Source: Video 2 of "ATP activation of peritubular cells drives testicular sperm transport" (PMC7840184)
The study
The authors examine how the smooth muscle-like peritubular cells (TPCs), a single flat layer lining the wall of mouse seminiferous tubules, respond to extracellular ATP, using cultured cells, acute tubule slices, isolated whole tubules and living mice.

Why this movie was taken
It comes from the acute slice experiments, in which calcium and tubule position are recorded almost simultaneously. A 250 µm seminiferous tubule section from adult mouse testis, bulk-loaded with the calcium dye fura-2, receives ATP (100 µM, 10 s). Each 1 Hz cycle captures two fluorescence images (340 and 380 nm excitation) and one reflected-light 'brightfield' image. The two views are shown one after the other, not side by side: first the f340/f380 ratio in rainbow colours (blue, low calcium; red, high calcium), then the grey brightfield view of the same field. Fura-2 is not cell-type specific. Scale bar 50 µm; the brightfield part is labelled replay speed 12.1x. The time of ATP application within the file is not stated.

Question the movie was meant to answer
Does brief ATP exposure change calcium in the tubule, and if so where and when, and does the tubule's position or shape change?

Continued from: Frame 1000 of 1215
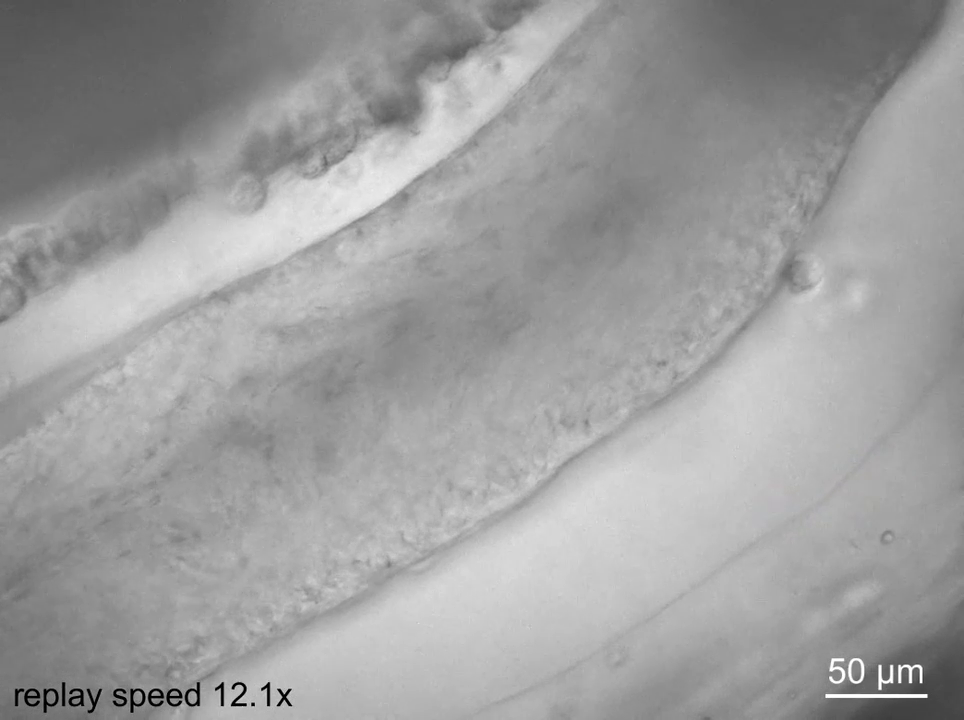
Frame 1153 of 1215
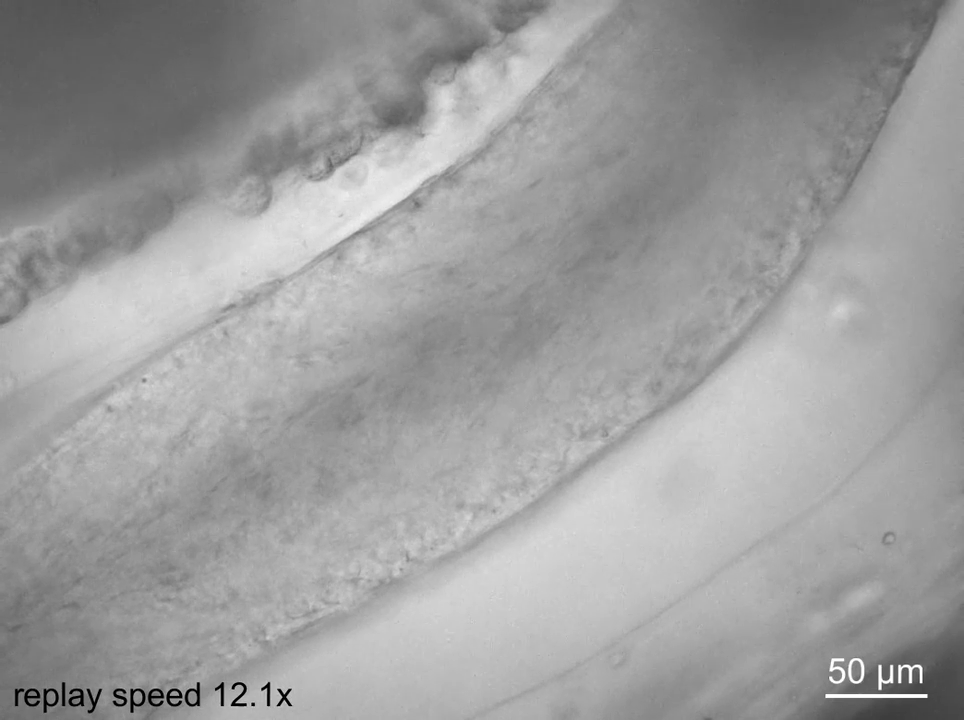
The tubule relaxes after ATP, following a last stretch of inward movement that brings parts of the responding wall to about 16 µm. The wall then moves back out by roughly 6–9 µm in the places that had moved most, its uneven bends smoothing into one continuous curve, while the opposite wall returns by about 6–13 µm. The return is fastest early and then slows. TPCs cannot push the wall outward, so recovery is probably passive: as calcium falls, myosin light-chain phosphatase lets cross-bridges release, and the stretched basement membrane and compressed contents restore the shape.

Recovery is incomplete: the responding wall still lies about 2–7 µm inside its resting line. Residual tone, slow viscoelastic recoil or a lasting shift of the slice could each leave it there. The loss of local waviness suggests uneven TPC tension had added to the sideways displacement. Wall and epithelium sharpen again, consistent with return in depth. Recovery argues against gross lasting damage, and no second contraction appears.

The rounded body that had come to lie against the wall disappears early, probably a loose cell that drifted away or out of focus.

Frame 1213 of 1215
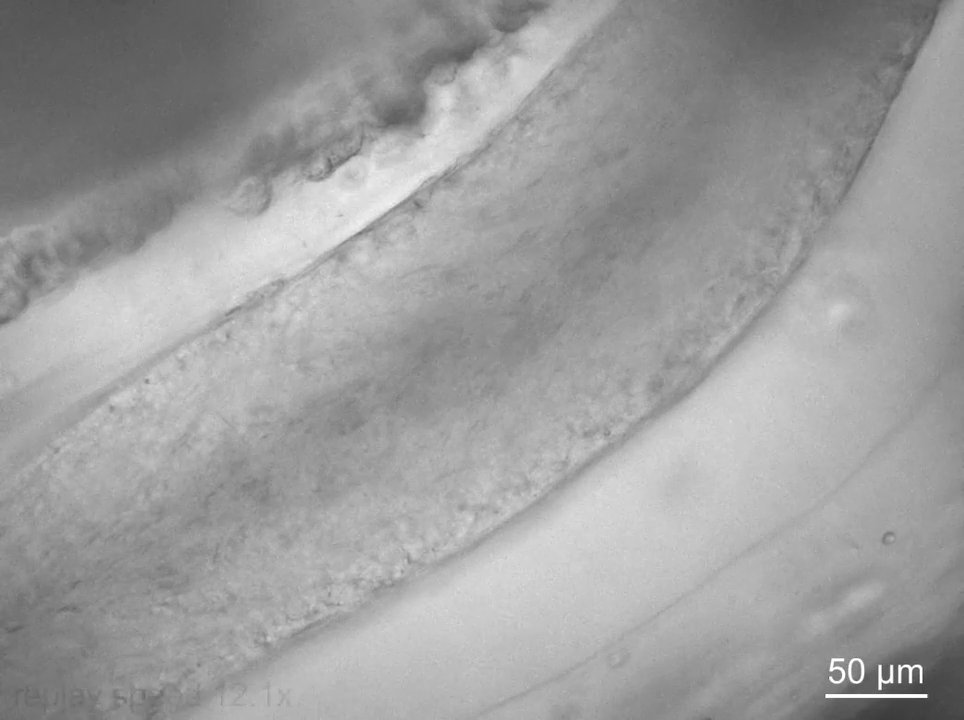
The tubule has nearly settled after its ATP response: the responding wall and neighbouring tissue hold their positions to within about a micrometre, while the opposite wall creeps back by up to 2 µm, with no new bending or change of focus. The TPCs show no second contraction. Passive recoil is therefore slow rather than wholly finished, and the responding wall remains about 3–6 µm inside its resting line. Since the calcium view also ended quiet, the TPCs have probably returned to low myosin light-chain phosphorylation, although a smooth wall cannot reveal its remaining tone.

Taken together, brief ATP was followed by a transient calcium rise, clearest in the wall cells along one edge, and by a displacement that began within about the same moment, peaked later and largely reversed. That sequence, with wall cells drawing closer together, supports calcium-driven TPC contraction, which in an intact tubule could help move luminal sperm and fluid, though no such transport is visible here. In other work, both P2X and P2Y2 receptors act in mouse TPCs, with P2Y signalling sufficient for contraction and P2X entry enhancing it (PMC9037061). One trial without a receptor blocker cannot separate them here, or identify the interior responders.

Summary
TPCs wrap the seminiferous tubule in a thin contractile sheet, so their calcium can control the shape of the tissue inside. Times are file frame numbers, because the frame rate is not given. In the calcium view, the TPCs were at low fura-2 ratio up to frame 436; everything before about frame 385 is a held image, and the ATP label appears near frame 415. By frame 439, profiles along one edge had risen almost together, with rises in the interior and the beginning of a slower one in the neighbouring tubule. Wall calcium stayed high until about frame 457, when the label went, and was near baseline by about frame 500. The wall was then close to its greatest displacement, and it had recovered about half of it by frame 592.

In the brightfield replay, the walls were still until about frame 970, then bent and moved. The responding wall had moved by about 5–13 µm at frame 1000 and by up to about 16 µm shortly after. It came roughly half to two thirds of the way back by frame 1153 where it had moved most, and was almost still by frame 1213. The probable chain is ATP receptors, calcium, myosin phosphorylation and shortening, then passive recoil. The receptor steps are known from other work (PMC9037061); the myosin steps are inferred.

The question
Yes: brief ATP was followed by a transient calcium rise, clearest in the TPCs along one edge, and by a largely reversible change in tubule position and local shape. Frames 436–439 show the calcium rise, about 457–500 its fall, and 970–1213 the displacement and partial recovery. Brightfield confirms movement independently of the dye. Both responses start about 24 file frames after the label, too close to order at this sampling; calcium clearly peaks and falls before displacement does.

The movie answers clearly for timing and for the responding wall, but only partly for the rest. The interior responders are unidentified, the opposite wall shows no clear calcium response, and much of the movement is sideways: both walls shift the same way and the tubule narrows by only a few per cent. Neighbouring TPCs on the responding wall did draw closer together, which favours contraction over a push. A sister recording of another tubule, with very small movement at 1 µM and more at higher doses, also argues against flow alone. Without a blocker, this trial supports but does not prove that calcium drove the movement.

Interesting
1. Rounded profiles just inside the wall brightened with the TPCs, one as strongly as they did. Sertoli or germ cells may sense ATP too, and mouse Sertoli cells have ATP-gated P2X2 currents in other work (PMC9037061), or these may be out-of-focus TPCs. Confidence that they are epithelial is low. A calcium indicator expressed only in TPCs or only in Sertoli cells, imaged confocally, would separate them.

2. Only one edge showed distinct responding cells, yet both walls moved, and the neighbouring tubule and one end of this tubule reached their highest ratio later than the TPCs. ATP access, TPC sensitivity or focus may differ across the slice, with the opposite wall simply dragged along. The delay is clear, but its cause and the neighbour's cell types are not. Reversing the flow direction, with a vehicle control and imaging in depth, would test this.

3. Calcium was almost back to baseline while the wall was near its greatest displacement, and at the end the responding wall still lay about 3–6 µm inside its starting line. Slow myosin dephosphorylation or viscoelastic recoil could cause this lag. I am confident of the lag, and fairly confident of the offset, although a small change of focus may contribute. Phospho-myosin time courses and phosphatase or myosin inhibitors could distinguish these causes.

